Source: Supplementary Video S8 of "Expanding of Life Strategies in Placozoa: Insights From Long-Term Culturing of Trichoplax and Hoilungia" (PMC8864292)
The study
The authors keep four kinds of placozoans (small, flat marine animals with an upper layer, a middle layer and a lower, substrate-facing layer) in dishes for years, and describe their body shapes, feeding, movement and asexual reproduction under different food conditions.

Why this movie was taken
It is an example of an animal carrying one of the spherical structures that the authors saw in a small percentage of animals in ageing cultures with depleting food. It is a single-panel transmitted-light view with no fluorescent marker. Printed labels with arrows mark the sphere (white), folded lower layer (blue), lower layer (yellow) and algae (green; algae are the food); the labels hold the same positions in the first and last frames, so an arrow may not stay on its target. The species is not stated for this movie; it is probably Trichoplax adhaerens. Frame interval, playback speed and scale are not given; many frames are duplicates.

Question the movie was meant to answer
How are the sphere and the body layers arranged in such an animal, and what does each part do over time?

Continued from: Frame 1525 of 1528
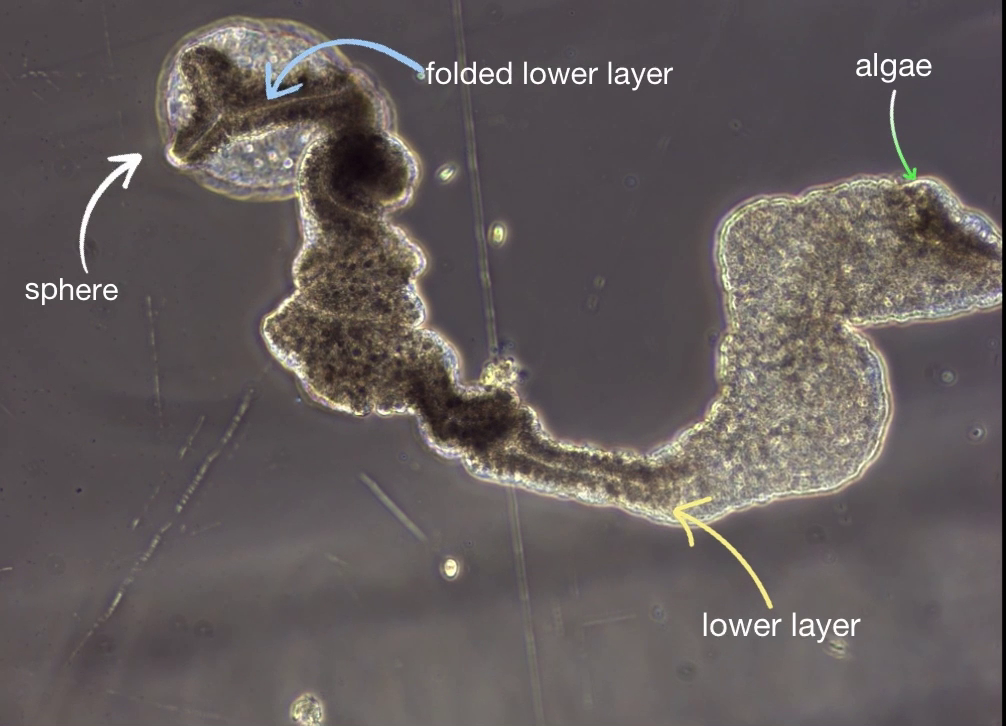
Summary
This placozoan crawls without muscles or neurons, probably on lower-layer cilia, as known in Trichoplax. No frame interval is given, so times are frame numbers. The flat limb advances from the start, meets algae by about frame 169, pushes them, then rides over them by frame 793. A dense algal core stays beneath the tissue, with little change in size or darkness, while the limb moves on (frames 937–1317). From about frame 1300 the arm over the food stops, then backs off slightly and buckles, while the limb behind keeps moving forward to the end. Algal lysis is never shown.

Behind the limb, the folded middle takes up strain: its lower folds narrow into a long pleat. The neck is drawn forward to about frame 541, drifts the opposite way until about frame 1129, and late on yields along the ribbon toward the limb. The rear therefore resists the pull at times, by adhesion, its own cilia, contraction or elastic recoil. The sphere swings sideways farther than the neck in the first third, and turns by roughly 20 degrees over the movie, but keeps its wall and folded lower layer.

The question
The movie answers this partly. Arrangement is fairly clear: a thin-walled sphere encloses a Y of folded lower layer that appears continuous, through a dense neck, with a scalloped middle and a flat, granular lower layer (frames 1, 793, 1317). Roles over time are clear for the flat limb, which crawls, covers algae and finally stalls over them in front (frames 445–1509), while the middle deforms under strain. The sphere is tethered to the neck but moves partly on its own, and shows no visible part in crawling or feeding. Its wall layers, fluid content, attachment to the substrate, origin and fate cannot be determined from this single transmitted-light view.

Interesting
First, the sphere and its Y turn together almost as a rigid body, even while the neck is nearly still (frames 1–301) or slides past (frames 937–1129). Opposed lower-layer faces may adhere, or the wall may hold the arm tips; the turning could come from neck twisting, water movement or surface cilia. Confidence is high that the sphere moves partly independently, low on cause. Imaging cilia on the wall, and sections through the Y, could test this.

Second, the front arm stops and folds over algae while the bend behind still advances. This could be a local feeding arrest, since Trichoplax pauses and folds its lower surface when feeding [PMC4558020], or buckling of an edge caught on food and pushed from behind. Confidence is high for the stall, low for feeding. Algal autofluorescence would show lysis, and high-speed imaging would show whether cilia stop.

Third, front and rear move apart during frames 637–937, perhaps from poorly coordinated ciliary drive along this elongated body. Confidence is moderate for opposition, low for cilia as its source, because slow recoil fits too. Imaging ciliary beat or severing the middle could separate them.

Fourth, a loose particle beside the lower folds travels forward at a steady pace, somewhat less far in total than the folds, while nearby debris stays put. Mucus or local ciliary flow may couple it to the body, or it may be a moving alga, so it is a poor gauge of bulk water movement. Tracer beads and mucus-binding lectins could test it.

